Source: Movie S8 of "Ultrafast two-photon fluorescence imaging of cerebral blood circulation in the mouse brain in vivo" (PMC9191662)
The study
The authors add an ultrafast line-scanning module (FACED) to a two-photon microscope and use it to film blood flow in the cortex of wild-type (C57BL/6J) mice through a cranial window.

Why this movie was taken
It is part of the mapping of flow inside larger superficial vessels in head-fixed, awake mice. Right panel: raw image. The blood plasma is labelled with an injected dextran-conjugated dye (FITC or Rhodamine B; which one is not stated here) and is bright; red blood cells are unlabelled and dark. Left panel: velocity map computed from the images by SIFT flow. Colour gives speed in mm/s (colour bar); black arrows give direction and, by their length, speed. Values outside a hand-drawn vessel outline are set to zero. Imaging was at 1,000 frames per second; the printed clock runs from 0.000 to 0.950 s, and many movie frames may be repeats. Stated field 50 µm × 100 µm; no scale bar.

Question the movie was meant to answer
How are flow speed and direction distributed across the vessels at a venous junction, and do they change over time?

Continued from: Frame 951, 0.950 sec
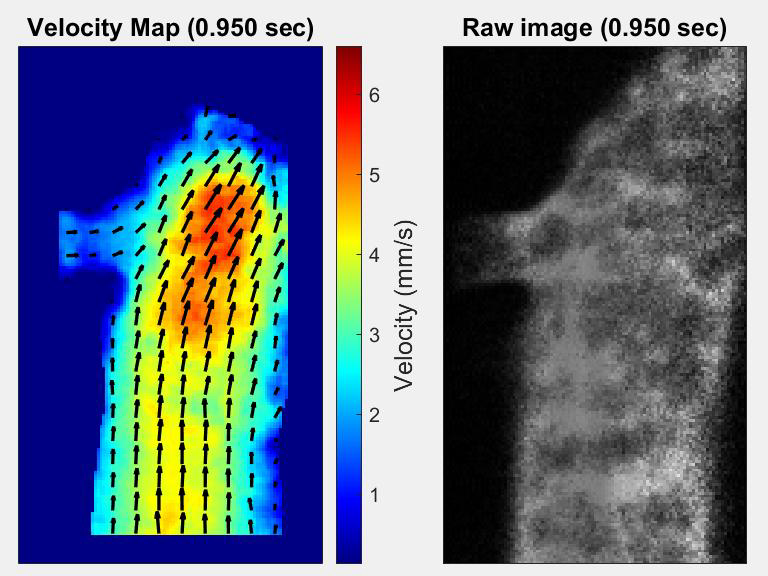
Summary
A superficial cortical vein collects blood from a narrow tributary (about 12 µm) into a wider trunk (about 32 µm) and carries it on in one direction. Red cells, dark in labelled plasma, trace smooth, probably laminar merging, with streaks curving from the tributary mouth into the trunk (0.360 s). Followed directly in the raw images, they average about 4.1 mm/s along the trunk's upstream axis, about 2.5 mm/s near its walls, nearly 5 mm/s in the core around and beyond the junction, and about 2.2 mm/s in the tributary.

This pattern persists to 0.950 s, but every segment pulses. Nine crests, near 0.08, 0.19, 0.28, 0.385, 0.48, 0.59, 0.69, 0.79 and 0.885 s, come about 0.1 s apart (9.8 per second), in step within a few milliseconds in trunk, junction and tributary. Meanwhile, blood crosses the field in roughly 25 ms, and plasma-rich packets repeatedly pass along the wall opposite the tributary.

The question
The movie answers this mostly. Direction is clear: trunk and tributary converge and leave together, with no reversal seen. Distribution is clear: flow is fast in the core, slower toward both walls, slowest in the tributary and fastest from the junction onward.

Speed changes over time, modestly and rhythmically, by about 9–10% from trough to crest everywhere. Several map features are not confirmed by the cells: the near-zero downstream end and far wall, the tributary's dips near 0.48 and 0.82 s, the 6 mm/s spots (0.654, 0.90–0.922 s), and the sideways shifts of the core.

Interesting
1. The pulse reaches a vein with little blur, and a small tributary shares it. Its rate matches awake C57BL/6 mice (8.1–10.6 heartbeats per second), and its size resembles the flow pulsatility index of about 0.09 reported for large cortical veins (PMC12822393). An arteriole recorded in the same study swings at about 9.3 per second, far more strongly. Vessel walls move by only about 0.1 µm, too little to create the swing. Confidence is high in the pulse, moderate to high that it is the heartbeat. Simultaneous ECG would test it.

2. The core speeds up from about 4.2 to 5 mm/s, starting before the tributary mouth, although the tributary should add only about 8% to trunk flow, assuming round vessels. The lumen may narrow in depth, or the imaging plane may lie nearer its axis there. Confidence is high in the measured speed-up, low in its cause. A three-dimensional vessel reconstruction with flow measured at several depths would help.

3. Red cells may be unevenly distributed across the trunk: plasma-rich packets recur along the wall opposite the tributary (0.402, 0.530 s). Confidence is low, because plasma signal on the tributary side is capped while typical brightness is similar across the trunk, and a large plasma gap also appears on the tributary side (0.654 s). Labelling red cells and imaging several depths would test this.

